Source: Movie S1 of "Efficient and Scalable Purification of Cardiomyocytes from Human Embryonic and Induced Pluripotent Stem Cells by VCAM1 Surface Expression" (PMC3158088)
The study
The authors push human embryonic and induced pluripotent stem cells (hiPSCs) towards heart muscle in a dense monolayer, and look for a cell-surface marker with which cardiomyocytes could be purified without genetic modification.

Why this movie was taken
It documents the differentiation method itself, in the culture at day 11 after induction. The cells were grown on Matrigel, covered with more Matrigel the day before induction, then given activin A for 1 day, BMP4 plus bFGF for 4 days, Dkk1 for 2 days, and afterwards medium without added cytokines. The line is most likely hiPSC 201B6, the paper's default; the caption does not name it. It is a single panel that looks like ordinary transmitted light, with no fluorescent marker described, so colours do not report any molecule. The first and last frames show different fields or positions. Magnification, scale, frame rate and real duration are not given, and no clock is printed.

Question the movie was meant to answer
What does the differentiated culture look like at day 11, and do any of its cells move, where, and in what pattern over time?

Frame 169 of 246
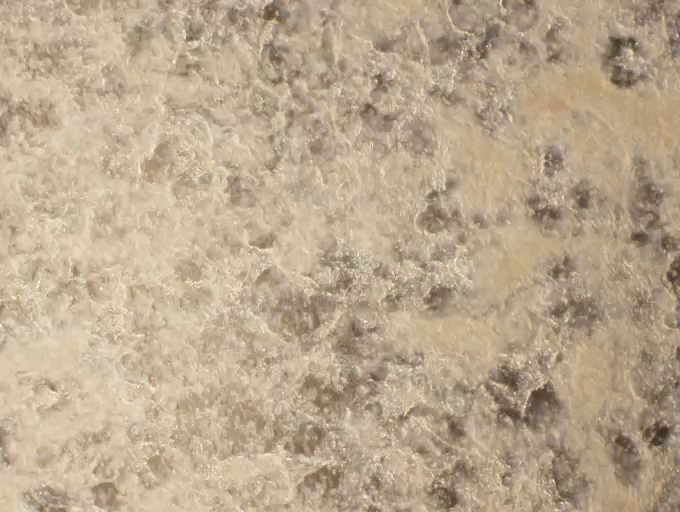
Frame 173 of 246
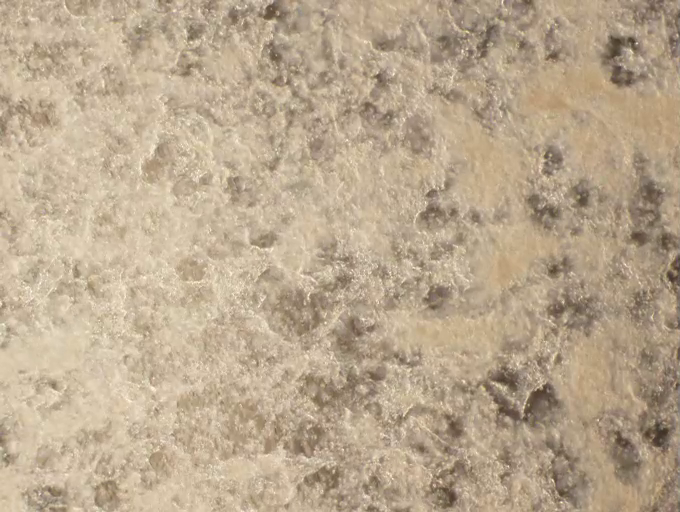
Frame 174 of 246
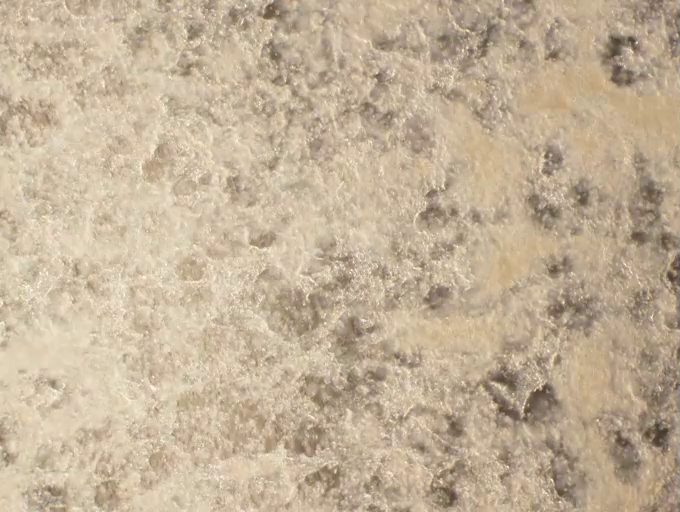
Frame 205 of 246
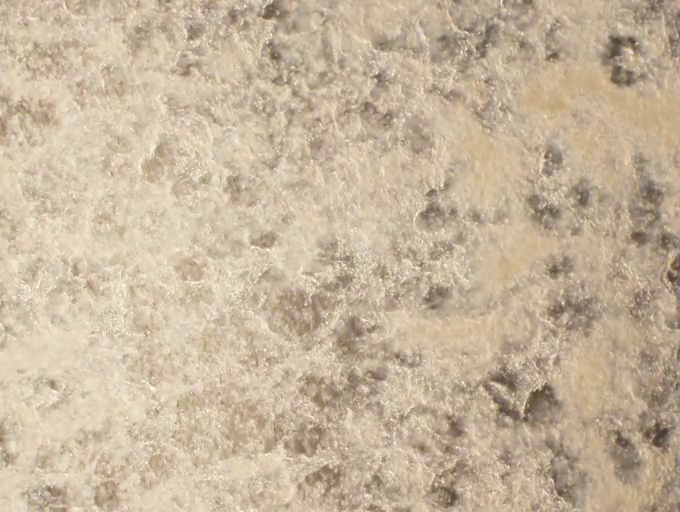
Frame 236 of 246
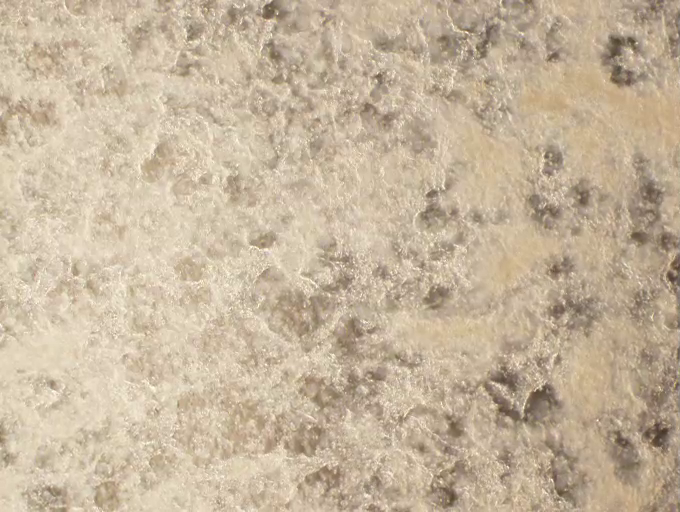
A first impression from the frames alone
The slower region beats evenly at about 17 frames, which simple dropped-beat conduction from a 10-frame source does not predict. Seen (timings from my frame-by-frame notes): the rough patch shortens near 172-173, 188, 206, 223 and 239, so its intervals are about 16, 18, 17 and 16 frames. The hollow region shortens near 176, 187, 196, 206, 216, 227 and 238. Established: if a follower only drops some impulses, its intervals should cluster near one or two driver cycles (about 10 or 20 frames), unless conduction delay varies strongly. Inference: the lag after the latest hollow beat runs from about 0-1 frame to about 7 frames, so this evenness favours a second pacemaker, perhaps weakly coupled and drifting close to a 5:3 ratio. Block with a changing delay (Wenckebach-like) remains possible. This weakens my notes' preference for regularly dropped beats. Two autonomous rhythms in one apparently continuous layer would mean the day-11 monolayer is not one syncytium.

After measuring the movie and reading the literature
Even slow heartbeat patch probably follows faster neighbours
In one field of a day-11 dish of human heart-muscle cells, a patch beats evenly but slower than the tissue around it, and in all four slow beats that could be timed the motion reached it from faster tissue, twice from below and twice from the left, which fits a follower better than a second pacemaker.

Two limits come first. This is one field with four well-timed slow beats and no electrical recording, and a simple capture simulation failed.

The observation holds. In the fourth field, motion splits into a slow domain of about 16.5-17 frames, which includes the rough layer and rounded dark patch, and fast tissue of about 10.2 frames below, right and left of it. Slow onsets in the core fall at 184.9, 202.5, 219.2 and 235.8, with near silence between them. The hollow peaks at 175.2, 186.4, 195.5, 205.6, 215.3, 226.1 and 237.2. The reader's timings were good, and the three clean intervals are not one or two driver cycles. The beat near 172 sits on an exposure change.

The step from evenness to a second pacemaker is not supported. A lone fixed focus predicts one order of activation. Instead, two of four beats run upward from the bottom of the field and two run from left to right. Along four-box chains from fast tissue to the centre, onsets are in order from exactly one side on each of the four beats, at all four thresholds and with two motion measures; plane fits give the same directions, above a shuffled null. Total lag is 2.8 to 4.2 frames. The reader's own refuting condition was that every slow beat should follow a traceable front; that is met for 4 of 4, although from two sides and not from the hollow alone. The second half of that condition, silencing the driver, cannot be tested.

The mechanism is inference. Waves reach the patch's sides out of phase, and whichever first finds it recovered may capture it. Against measured beats, captured fronts arrive about 12-14.5 frames after the last slow beat and blocked ones by about 11, but this sorting is post hoc and one value rests on the uncertain first beat. With fixed delay the rule does not reproduce the sequence. The chains were chosen after viewing the maps, pull may mimic a front, beat 4's tilt is shallow, and the right side also moves early on beats 2 and 3. A latent pacemaker that fuses with incoming waves remains possible, at about one in four.

Areas 1 and 2 are almost uniformly near 10 frames; area 3 has slow domains with irregular gaps that do not serve as a clean control. The paper says only that beating clusters spread by day 11, and none of its four figures plots rhythm. Regional rhythms and moving origins are known. If the follower reading is right, the patch is coupled to its neighbours, not isolated.

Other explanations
1) Second pacemaker, weakly coupled, near 5:3 (about 25%). For: even intervals, silence between beats, failure of the simple capture simulation. Against: a lone fixed focus predicts one activation order, but the order changed between beats, 2 and 2. Not excluded: a latent focus fusing with incoming waves, or being reset by them.
2) Dropped beats of one source at exactly 1x or 2x (under 3%). Against: intervals are 16.3-17.6, not 10 or 20.
3) Single-entry Wenckebach (about 4%). Against: needs delay swings of about 6-7 of 10 frames and one entry side; two were seen.
4) Mechanical pull, exposure, codec or drift making the slow rhythm (about 3%). Against: compact domains, agreement of two measures. Pull may still blur borders and bias entry times.

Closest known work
Nearest opened: PMC8886216 (passages): video of cultured cardiac monolayers finds sub-regions whose contraction rhythm departs from the rest and whose synchrony changes with time. Same: regional rhythms from plain video. Differs: animal cells, and the passages read report no near-5:3 follower or changing entry side. What is left as new is only that detail, in one human field.
PMC8920264 (passages): pacemaker region translocates between beats in stem-cell cardiomyocyte layers on arrays. Same: activation origin moves. Differs: the passages show array-wide shifts, not a slower sub-region.
PMC4452796 (passages): spatial and temporal instability and re-entry in rat monolayers. PMC5339708 (passages): activation maps of hESC cardiomyocyte sheets.
Not opened: PMC6610482, PMC5644204. Rate-dependent block and Wenckebach conduction are established knowledge; ten searches in this library are not proof of absence.

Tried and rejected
Fixed-refractory, fixed-delay capture simulation: failed at all values. Threshold onset trains from fast tissue at the bottom were uneven (7.9-11.3 frames), and bottom displacement intervals were also variable (8.2-11.4, SD 1.1), so 'steady fast driver' is clean only at lower left (SD 0.3). Right-edge threshold train skipped or split beats. Displacement at far upper left was too mixed to time. The area 3 slow domains were not used as a clean dropped-beat control: intervals were 20.4 then 14.2 in one, 13.5-16.2 in another, and 9.4-11.0 at upper right, so they do not fall simply on 1x and 2x.

